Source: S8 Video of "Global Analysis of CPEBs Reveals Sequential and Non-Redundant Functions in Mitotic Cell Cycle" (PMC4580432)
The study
CPEBs bind a short element (CPE) in the 3'UTR of some mRNAs and can repress or activate their translation. The authors deplete each of the four CPEBs in turn in human HEK-293 cells, using shRNAs switched on by IPTG, and examine cell division and reporter translation.

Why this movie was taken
It is the CPEB2-depleted condition in a set that also has control cells, the other three depletions and a CPE-mutant reporter. Cells stably carry two reporters: a destabilised GFP (half-life about 2 h) with a CPE-containing cyclin B1 3'UTR, and a destabilised RFP (half-life about 8-12 h) with a control 3'UTR. Recording began two days after shRNA induction, on a spinning disk confocal. Two greyscale panels show the same field; they are unlabelled, probably GFP left and RFP right, but this is not certain. Methods give one image every 10 min; no clock or scale bar is visible.

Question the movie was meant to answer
In cells depleted of CPEB2, how does the brightness of each reporter behave over time, including around any cell division?

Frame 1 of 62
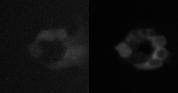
These are human HEK-293 cells, depleted of CPEB2 for about two days, and they report on translation through the 3'UTRs of two mRNAs. CPEBs bind the CPE in cyclin B1 mRNA and, depending on their partners and phosphorylation, either hold its poly(A) tail short and translation low or promote tail lengthening and translation. In other systems this helps cyclin B1 rise toward mitosis. Here the cyclin B1 3'UTR drives a GFP lasting about 2 h, so its brightness should follow recent synthesis. The RFP with the control 3'UTR decays over 8-12 h and reflects general expression more slowly. If CPEB2 normally restrains the CPE mRNA, GFP could be high without it; if CPEB2 activates it, GFP could stay low or miss a rise around division.

At the start, a small cluster of cells surrounds a dark centre, which could be a gap, an out-of-focus region or a cell with little reporter. The probable RFP is modest and uneven between neighbours; some cells have a brighter rim around a dim interior, probably cytoplasm around a nucleus that holds less reporter. The probable GFP is faint and diffuse, suggesting low accumulation, although the panels' display scales may differ. No cell is clearly in mitosis, so this serves as the baseline.

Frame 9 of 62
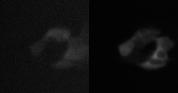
Over roughly 80 minutes the cells hold both reporters near their starting levels, and none visibly divides. The probable GFP stays faint, with no sustained rise. With a half-life of about 2 h, it would fall to roughly 63% if synthesis stopped, so its approximate persistence suggests that some translation from the cyclin B1 3'UTR still balances decay without CPEB2. This is tentative, because the signal is close to background and some of it may be autofluorescence or out-of-focus light. The probable RFP would lose only about 10% in this time, so its steadiness says little about current synthesis.

The cells shift and reshape slightly against one another, as attached HEK-293 cells do, and the dark centre becomes narrower and more slanted. Two cells keep a dim interior within a brighter rim, supporting the reading of nuclei surrounded by reporter-rich cytoplasm. The compact, evenly filled cell at the cluster's edge stays single; its shape alone does not show that it is in mitosis.

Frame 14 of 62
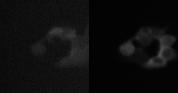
The cell at the cluster's outer edge is rounding up and pulling back from its neighbour, so it becomes the best candidate so far for an approach to mitosis. Over about 50 minutes it changes from a wedge joined to the upper cells into a nearly round body, and a dark gap opens beside it from about halfway through the interval. In mitosis, loss of adhesions and a stiffening actomyosin cortex would cause this, but a migrating or detaching interphase cell can also round. Its even filling would fit nuclear envelope breakdown, yet it was already evenly filled earlier, and no cleavage is visible.

Its probable GFP becomes more compact but not clearly brighter, and rounding alone could concentrate the signal along the light path. There is thus no evidence yet of a translational surge from the cyclin B1 3'UTR. The two neighbours on the opposite side keep clear nuclear shadows, so they probably remain in interphase, and their probable RFP is broadly steady.

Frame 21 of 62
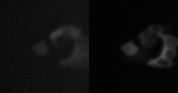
The rounded outer cell does not go on to divide here, which weakens my earlier mitosis reading, but it begins to accumulate the cyclin B1 3'UTR reporter. Over about 70 minutes its probable GFP climbs by roughly a quarter, to about 1.5 times its starting level, while its probable RFP stays level. A change in one reporter only is not what compaction or a focus shift would give, and it starts while the cell's outline area is steady. More translation from the CPE-bearing mRNA, perhaps as the cell nears G2, or a steadier mRNA would fit. The cell stays single with no furrow, becomes more angular and draws out a pointed outer edge, so it looks more like an attached cell re-spreading than one in a typical hour-long mitosis.

Elsewhere the cells rearrange: the lower cell extends a tapered tip, and a faint, spread area at the upper edge gathers into a small body with a dim centre, probably a neighbour retracting rather than a daughter cell, since no cleavage precedes it. Nuclear shadows persist in the cells opposite.

After 200 minutes, GFP without synthesis would be near a third of its start, so translation clearly continues without CPEB2. The upper cells are relatively rich in probable GFP but poor in RFP, and the outer cell is the reverse.

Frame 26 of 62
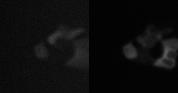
The cells keep remodelling their contacts, and none divides, while the outer cell goes on gaining probable GFP. Its CPE reporter is now about 1.65 times its starting level, with probable RFP still close to its own start, so accumulation from the cyclin B1 3'UTR outpaces a 2 h decay that, without synthesis, would leave near a quarter. This is slow build-up over two hours rather than a burst, and it happens without CPEB2, so another activator, or release from repression, could drive it.

The upper cells loosen from the group opposite: their bridge thins, then a dark gap opens over the last 20 minutes or so, while the upper cell's far side draws out into a slender process. This probably reflects weakening cell-cell adhesion with actin-driven protrusion. The lower cell pulls in its tapered tip, and the outer cell loses its pointed edge and lengthens slightly, still single. The small dim-centred body I took for a retracting neighbour breaks up into irregular lobes, so it may have been only a passing fold or protrusion.

The upper cells, including the new process, remain relatively rich in probable GFP and poor in RFP. Nuclear shadows still mark the lower cells opposite as interphase.

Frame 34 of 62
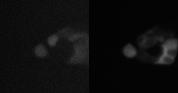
The outer cell compacts and its CPE reporter climbs further, to more than twice its starting level. Over these 80 minutes its probable GFP rises by about 40%. Its outline area shrinks by about a fifth, mostly in the first 30 minutes, and its probable RFP brightens by about 25%. Compaction explains the shared part of the rise, but the GFP:RFP ratio also grows, so synthesis from the cyclin B1 3'UTR probably still exceeds decay. A round, retracted cell with rising CPE reporter is what G2 or mitotic entry would look like; no furrow or chromosome marker confirms it, and it was already evenly filled before.

A GFP-rich cell at the near end of the upper group also rounds up. It stays elongated and joined to its neighbours for most of the interval, then condenses in the last 20 to 30 minutes through cortical contraction and loss of adhesion. Its probable GFP brightens only modestly, which compaction could explain, and it shows no matching bright sphere of probable RFP, in keeping with its RFP-poor balance.

The upper cells withdraw their slender process and seem to regain contact with the group opposite, so the loosening was probably temporary. The lower cell keeps its nuclear shadow, consistent with interphase.

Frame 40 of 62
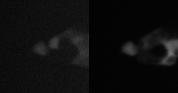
The outer cell's CPE reporter levels off at a little over twice its starting brightness, so synthesis from the cyclin B1 3'UTR now roughly balances decay. Its GFP:RFP ratio, about 0.33 at the start, is near its highest, 0.57–0.6, during this hour. The cell stays compact and single; it becomes more angular and draws out a blunt point late in the interval, probably through changing adhesion and cortical tension. A mitotic cell would usually stay rounder, so its cell-cycle stage remains open.

The rounded GFP-rich neighbour loses its round shape without dividing, so it looks more like an interphase cell that contracted and reshaped. It becomes an angular wedge within about 20 minutes and shows no furrow. Its probable GFP stays broadly level, supporting compaction rather than a burst of translation as the source of its earlier brightening.

The lower cell keeps its nuclear shadow, consistent with interphase.

By 390 minutes, GFP without synthesis would be near a tenth of its start, yet the outer cell has doubled its signal, so the CPE reporter is being actively translated without CPEB2. RFP without synthesis would be near 57–69%, and in the outer cell it is above its starting brightness, though compaction contributes.

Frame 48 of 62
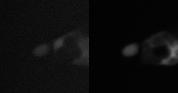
The outer cell's CPE reporter turns from its plateau into decline. Its probable GFP holds for the first 20 minutes, then falls by about a fifth over the next hour, while its probable RFP drops by only a few percent relative to frame 40. The cell hardly spreads, smoothing from an angular body into an oval of nearly the same area, still single and without a furrow. With RFP steady, thinning or a focus shift is an unlikely cause, and the neighbour's steady GFP argues against general bleaching. Reduced synthesis from the cyclin B1 3'UTR fits best, because the short-lived GFP reports a drop first; faster mRNA decay would look the same.

The GFP-rich cell lengthens into a spindle shape and draws away from the outer cell, probably by contracting and keeping hold of the upper group. Its GFP stays broadly steady, so the two cells' CPE reporters do not change together.

The dark centre has become a rounder void inside a faint RFP zone. This favours the nucleus of a reporter-poor cell over an empty gap, though out-of-focus light could mimic it. The lower cell keeps its nuclear shadow, consistent with interphase.

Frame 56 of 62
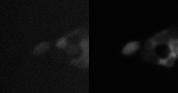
The outer cell probably makes less CPE reporter now than earlier. Its probable GFP fades further while its probable RFP changes little, so the cell stays a clear oval in one panel and grows faint in the other. Over the 160 minutes since frame 40, halted synthesis would leave about 40% of the GFP but roughly 80–86% of the RFP; the cell keeps about 65% and 95%, so a partial slowdown fits. A loss this fast also supports the faint panel being the short-lived GFP. The GFP-rich cell stays bright, which argues against uniform bleaching, though a local focus change remains possible.

That GFP-rich cell shortens from a spindle to a compact body against the upper group, widening its gap from the outer cell. Contraction toward its remaining contacts would explain this; it shows no furrow, and no other cell divides.

The RFP void becomes rounder and sharper, yet its place in the GFP panel now holds a faint glow. This weakens my nucleus reading: an RFP-poor cell with a little GFP, or overlying out-of-focus light, fits as well. The lower cell keeps its nuclear shadow.

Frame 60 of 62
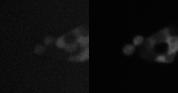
The outer cell divides, the first clear cytokinesis in this movie. It is still a single oval 20 minutes before this frame. Within the next 10 minutes it pinches at the middle into two lobes of similar size, and these then round into separate daughters. An actomyosin ring constricting across the cell's long axis would do this at such speed. The irregular outlines and short projection during pinching probably reflect cortical blebbing. Apoptotic fragmentation is less likely given two equal, compact bodies, though DNA is not visible.

The start of this mitosis remains unclear. The cell had been compact for about five hours, whereas in the control movie cells round only about half an hour before cleaving, so a prolonged mitosis is possible.

Its probable GFP, which had doubled and then fallen, is back near its early level at cleavage and stays faint in both daughters, while RFP remains clear in each. The CPE reporter can thus rise before division without CPEB2, but it is not held up through cleavage; in the control movie GFP is near the display ceiling when cells cleave. That would fit CPEB2 sustaining translation late in mitosis. General mitotic repression could also contribute, and one cell cannot separate these. The undivided GFP-rich neighbour stays brighter as it spreads against the upper group.

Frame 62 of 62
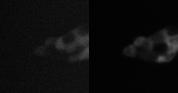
The two daughters leave mitosis and start to re-spread. They are still compact 10 minutes after the previous frame, then flatten and become angular over the last 10, and the inner daughter broadens toward the GFP-rich neighbour and appears to touch it. Regrowing adhesions and relaxing cortical tension would explain this, and such coordinated spreading makes apoptotic fragmentation still less likely.

Both daughters dim in probable RFP as they spread, yet decay alone would remove only about 2–3% in 20 minutes, so thinning is the likelier cause. Probable GFP stays faint in both, with no rise after cleavage; thinning would also mask a small change.

The one division seen here thus comes after the CPE reporter has risen about twofold and then fallen most of the way back, while RFP largely persisted. The rise shows that CPEB2 is not needed for all activation of this mRNA; the fall before cleavage would fit a later, sustaining role. A 2022 study describes CPEB1 as essential at the G2/M transition and CPEB2–4 as acting later [PMC9465852], which matches that order, but one cell cannot prove it, and the GFP-rich neighbour keeps its signal throughout.

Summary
CPEBs bind the CPE in cyclin B1 mRNA and can restrain or promote its translation. Here the short-lived GFP with that 3'UTR follows recent synthesis, while the longer-lived RFP reflects general expression. In these CPEB2-depleted cells, probable GFP is dim but actively made. In the outer cell it holds for about two hours, climbs from about 130 min to a plateau at roughly 2.2 times its start between about 330 and 410 min, then falls to about 1.3 times by 570 min. Its RFP rises only about 1.3-fold as the cell compacts, and then holds. The outer cell rounds by about 130 min, becomes angular by 200 min and compacts from about 280 min; a GFP-rich neighbour rounds by 330 min and relaxes by 390 min without dividing. The outer cell is still single at 570 min, then pinches and forms two compact daughters by 590 min. By 610 min the daughters flatten, and the inner one appears to touch the GFP-rich neighbour. Both stay faint in GFP.

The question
Mostly for one cell. Without CPEB2, probable GFP in the cell that divides doubles hours beforehand, while the GFP:RFP ratio goes from about 0.33 to 0.6, then returns to about 0.35 before cleavage (frames 14–58). There is no rise at cleavage or in the daughters (frames 59–62). Probable RFP persists through division, then dims modestly as the daughters spread. In the control movie, GFP also climbs but is near the display ceiling when cells round and cleave, and dims only later. This fits CPEB2 being dispensable for the first rise but needed to sustain cyclin B1 3'UTR translation late in mitosis, in line with CPEB1 acting at G2/M and CPEB2–4 later [PMC9465852]. However, only one cell divides, its mitotic entry is not marked, the GFP-rich neighbour keeps its signal, and the movies' display scales may differ. The fast fall supports the faint panel being GFP, without proving it.

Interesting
1. Neighbouring cells hold different GFP:RFP balances for hours (frames 21–56). This could mean uneven CPEB2 depletion, different cell-cycle phases or unequal reporter integration. I am fairly sure of the difference but not its cause. Measuring CPEB2 and both reporter mRNAs in single cells, with a cell-cycle sensor, would separate these.

2. The outer cell stays compact for about five hours before cleaving (frames 29–58), whereas control cells in the sister movie cleave about 30 min after rounding. It may be a prolonged mitosis: in the histone-labelled sister movies, condensed chromosomes take about 5 frames to separate in a control cell and nearly 30 in a CPEB2-depleted one. Its angular spells argue for an interphase contraction instead, as in the GFP-rich neighbour (frames 34–40). I lean slightly toward a long mitosis, with low confidence. A histone marker alongside the reporters would decide.

3. GFP in the outer cell doubles and then declines over roughly three hours before cleavage, while RFP and the neighbour's GFP hold steady. I am confident of the rise and fall, less of the cause: falling CPE-dependent translation, or general repression during a long mitosis. Its decline is slower than a 2 h decay, so synthesis probably drops without stopping. A CPE-mutant GFP in CPEB2-depleted cells, followed with a chromatin marker, would distinguish these.

